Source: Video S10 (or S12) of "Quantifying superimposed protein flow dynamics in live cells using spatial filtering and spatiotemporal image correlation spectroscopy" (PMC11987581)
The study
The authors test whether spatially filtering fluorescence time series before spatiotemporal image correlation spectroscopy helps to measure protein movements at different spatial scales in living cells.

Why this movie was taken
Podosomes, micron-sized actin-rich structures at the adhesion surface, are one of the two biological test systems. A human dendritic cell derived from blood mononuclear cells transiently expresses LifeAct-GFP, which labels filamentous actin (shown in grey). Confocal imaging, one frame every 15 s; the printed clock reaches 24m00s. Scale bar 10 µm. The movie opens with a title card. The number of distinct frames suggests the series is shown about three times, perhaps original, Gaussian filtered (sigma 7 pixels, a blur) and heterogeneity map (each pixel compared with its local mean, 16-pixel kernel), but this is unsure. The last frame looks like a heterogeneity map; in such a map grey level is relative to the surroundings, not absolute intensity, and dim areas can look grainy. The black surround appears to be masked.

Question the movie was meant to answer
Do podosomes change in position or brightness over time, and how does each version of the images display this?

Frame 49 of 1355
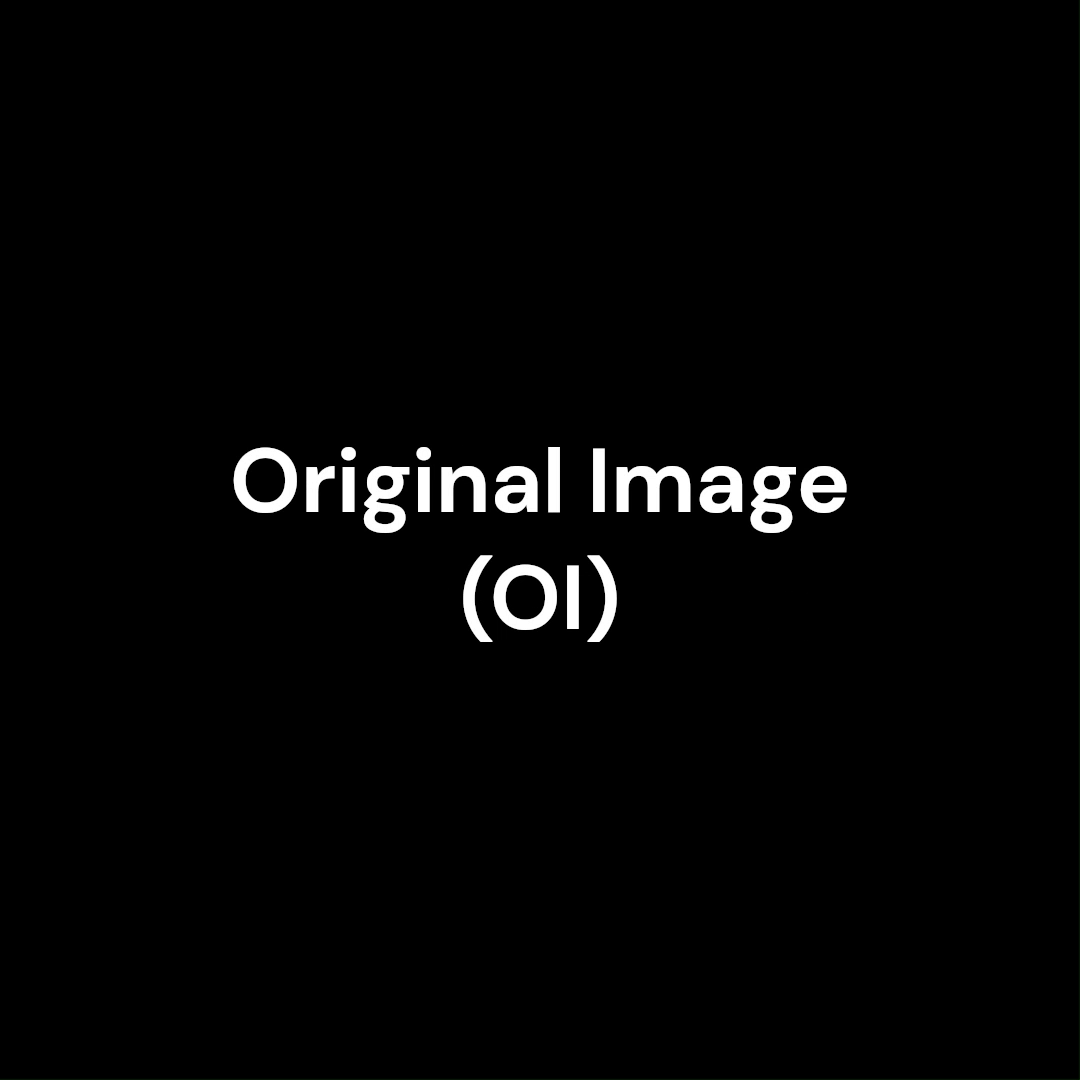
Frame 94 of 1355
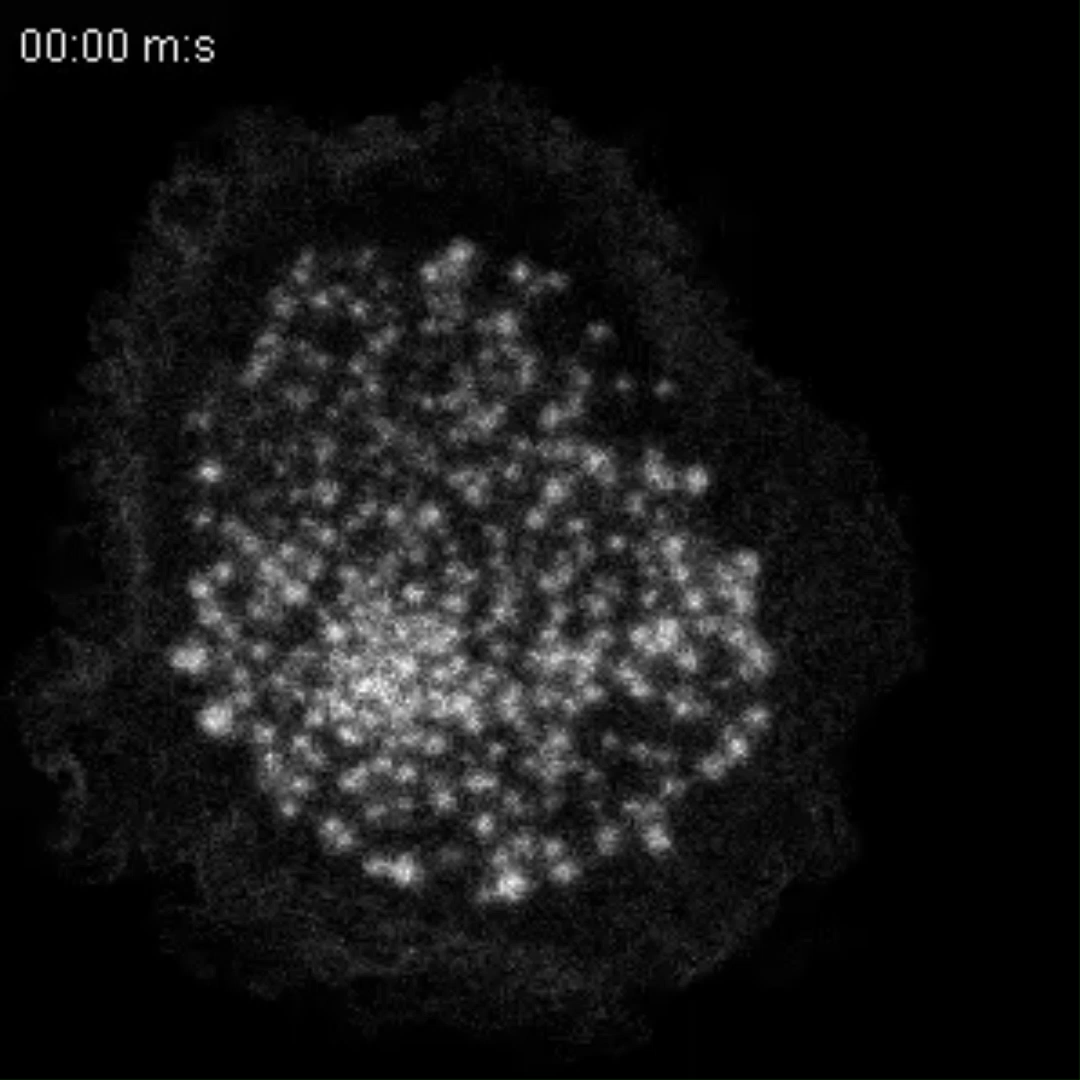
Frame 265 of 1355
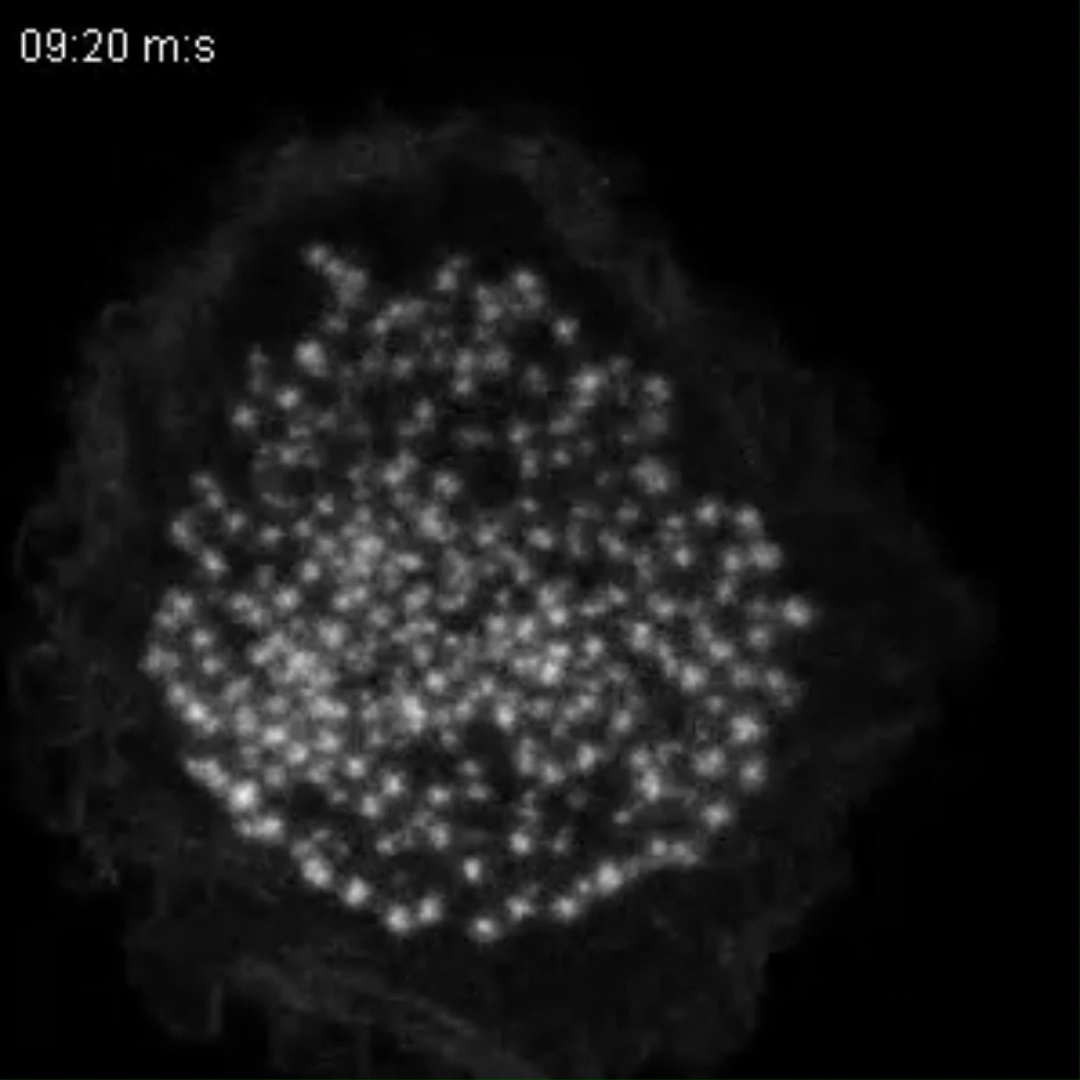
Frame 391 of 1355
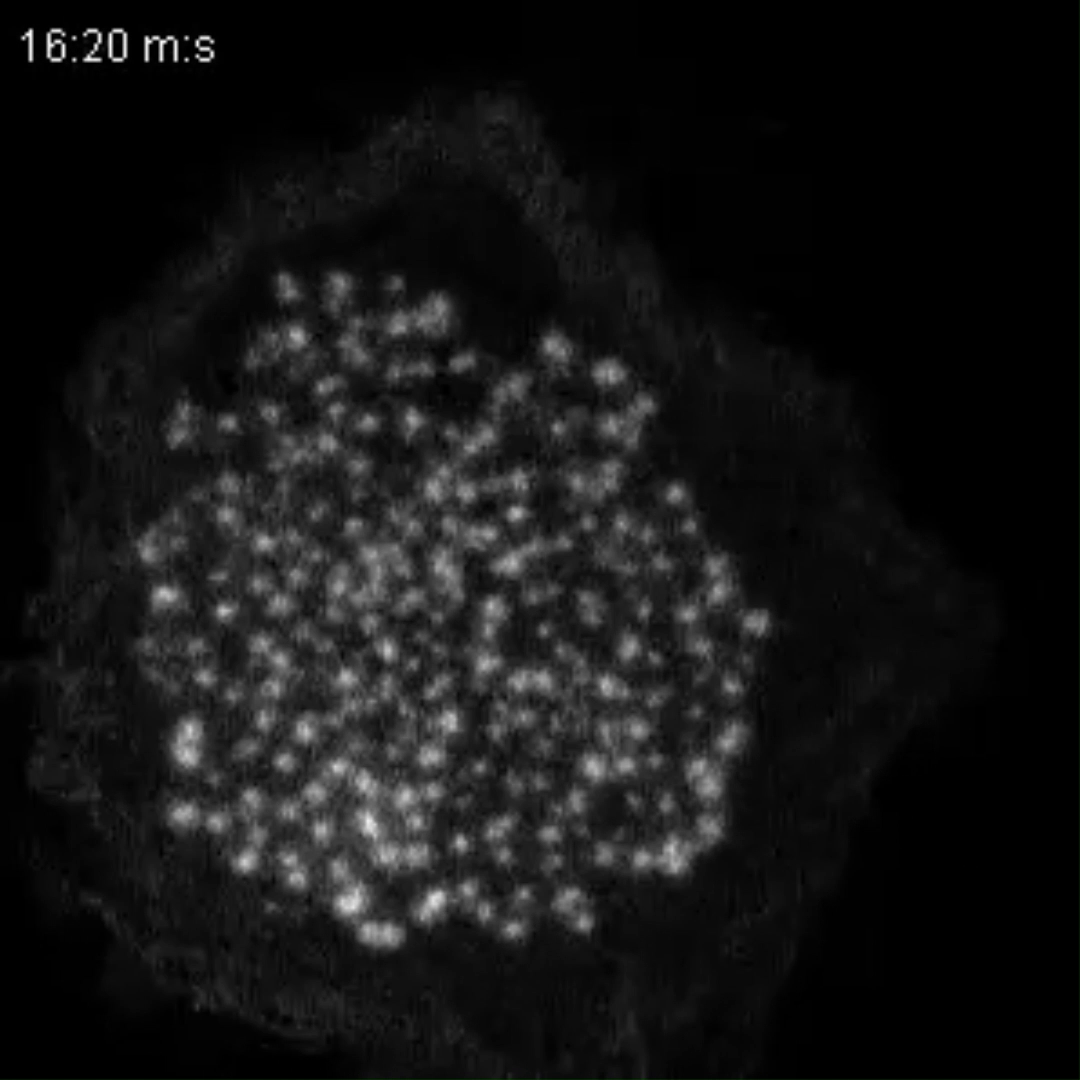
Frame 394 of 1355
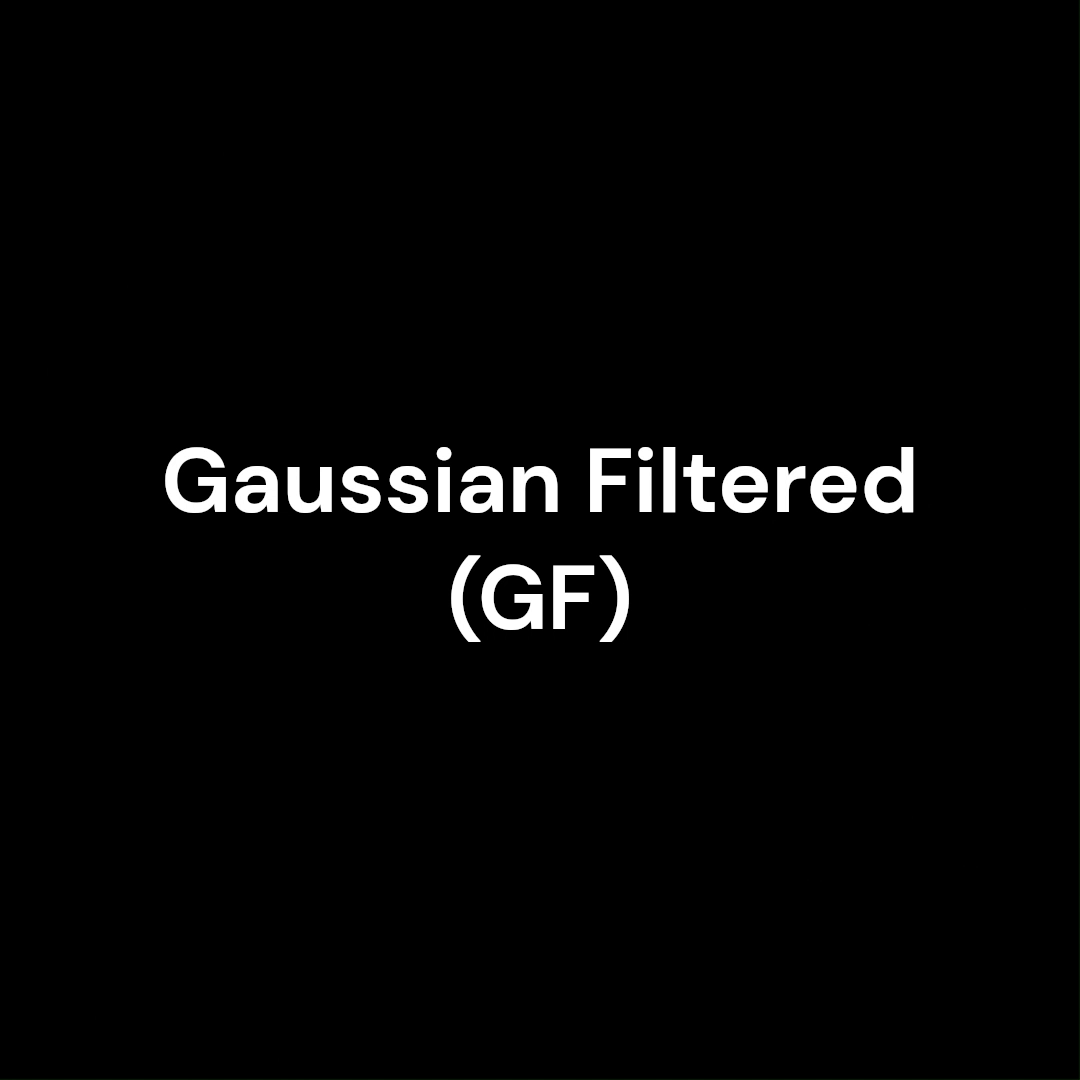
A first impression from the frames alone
The lamella holds or extends a corner while the podosome field retreats behind it. Seen: early on this flank has a fairly narrow, rounded margin. Later the outline has a pointed lateral corner, while the podosome border on the same side lies farther in, leaving a wide core-poor lamella (frames 348-391, also filtered frames 652-739). The upper margin also becomes more angular. Because the cell edge and podosome border do not move together, stage drift alone cannot explain it. Inference: lamellar protrusion or anchorage and podosome positioning may be uncoupled, perhaps as the cell slowly polarises, with corners acting as anchor points under tension.

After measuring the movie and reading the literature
Cell corner holds as nearby podosomes fade away
In one immune cell the right side pushed out into a pointed corner over about nine minutes and kept it, and some minutes later a few of the outermost actin feet behind that corner were lost, at least two of them fading where they stood, leaving a wider bare rim.

This is one dendritic cell, and the cause of what it does is untested: no adhesion or myosin marker was imaged, and I found no second cell.

The cell carries a central field of podosomes surrounded by a thin, core-poor lamella. The first reader saw the right flank turn from rounded to pointed while the podosome border there ended up farther in. Both are in the pixels. Over 99 segmented raw frames the right edge moved out by about 1.7 µm and the core-poor rim widened from 6.4 to 8.7 µm. The corner sharpened from about 125 to 102 degrees, and the advance held at four thresholds although the lamella dimmed. Times use the 15 s interval in Methods.

The changes are successive. The corner was built in about nine minutes and then stayed, while the border at first moved outward with it. The border then fell back by about 1.6 µm from its maximum, fastest around frames 277-295. Compared with its start it lost only about 0.6 µm, so most of the widening is edge advance.

"Retreats" needs correcting. Of three outermost spots beyond the later border, two faded where they stood and the third could not be followed. Texture near the border moved only 6 px over the whole series, which rules out stage drift and makes wholesale sliding unlikely. Against a simple loss, at least three spots just inside dimmed and recovered in place in the same minutes, and the border partly rebounded by frame 310 before ending lower. The fall therefore mixes core loss with a passing dimming wave. Podosomes at left and bottom drifted outward meanwhile.

Around the outline, edge and border changed together in the first half (r=0.68) but not in the second (r=0.11), when both corners gained the most lamella. This fits the reader's uncoupling, but the edge was also quieter then, and border steps as large or larger occur away from corners. Anchorage, tension and polarisation remain guesses; the authors call the cells nonmigratory.

The paper shows the corner in Fig 5A, and its zoomed box covers this border in the same interval, but it discusses intensity waves and podosome displacement, not the lamella.

Podosome assembly at the front behind extending lamellae, with loss at the back, is known (PMC3037472), as is core turnover on a lasting integrin framework (PMC4179490). What is left is one event in which outermost podosomes were lost behind a held corner: a modest variant. Many cells with edge, podosome, paxillin and myosin labels would test whether corners matter.

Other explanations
1. Whole-cell or stage drift: edge and border would shift equally. They do not (+40 px edge, -19 px border at 0°; texture about -6 px). Under 3%.
2. Display contrast or bleaching: dimming should pull the edge in, yet it moves out at every threshold. Podosome mean falls 67 to 58 and the apparent border loss depends on threshold, so it may exaggerate the loss; the two followed peaks vanish locally. About 5% as main cause.
3. Inward sliding of the field: right-border texture -6 px, centre -12 px; outer box within about 5.5 px in frames 280-310. A minor contribution, about 8% as main cause. Texture matching follows bright spots and could miss a slow remodelling.
4. Ordinary wave or border fluctuation unrelated to the corner: eight-frame border steps reach -87 px elsewhere, and an upper-right gap opened and refilled. No test separates this from a link to the corner. About 55%.
5. Local lift-off or focus change: the lamella stays visible there, but there is no z-stack. About 7%.
Rivals 4 and the main explanation can both be true.

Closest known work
Nearest: PMC3037472 (passages read): in migrating dendritic cells new podosomes form at the front of the cluster as lamellae extend, while those at the back disassemble. Same: border follows protrusion, as in our first half. Left as new: loss of outermost podosomes behind a held corner in a non-migrating cell, 1 event in 1 cell.
PMC5062568 (passages read): same cell type and STICS; flow in the cluster, and separate retrograde flow at the cell edge. Differs: no lamella width or border tracking in the passages read.
PMC4179490 (passages read): actin cores are transient while the integrin framework persists; about 17% of sites host a returning core. Fits fading and recovery in place. Differs: no edge shape.
PMC3609734 (passages read): actin turnover in dendritic cell podosomes only.
PMC10202956 (searched for border and lamella words): wave model; only a reference matched.
Evans 2003 (PMC2199349), seen only as a citation: podosomes assemble at the leading lamella in macrophages. Not opened.

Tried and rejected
Cross-correlation by brute force gave no output and was redone. The first angle-correlation script failed on missing values and was redone. Left and bottom edges touch the image frame; angles with over 10% clipping were dropped from the angle test, and the bottom lamella cannot be judged. Drift, bleaching and display contrast were rejected as main causes. Not run: automatic tracking of every border podosome, a shuffled-angle test of the corner link, and a rerun of STICS. Claims narrowed on re-check: "all outer podosomes fade in place" became 2 of 3 followed; "no row re-forms" was dropped because the border partly rebounded by frame 310; most net widening is now assigned to edge advance. Filtered series and s012/s013 are the same recording, not repeats.

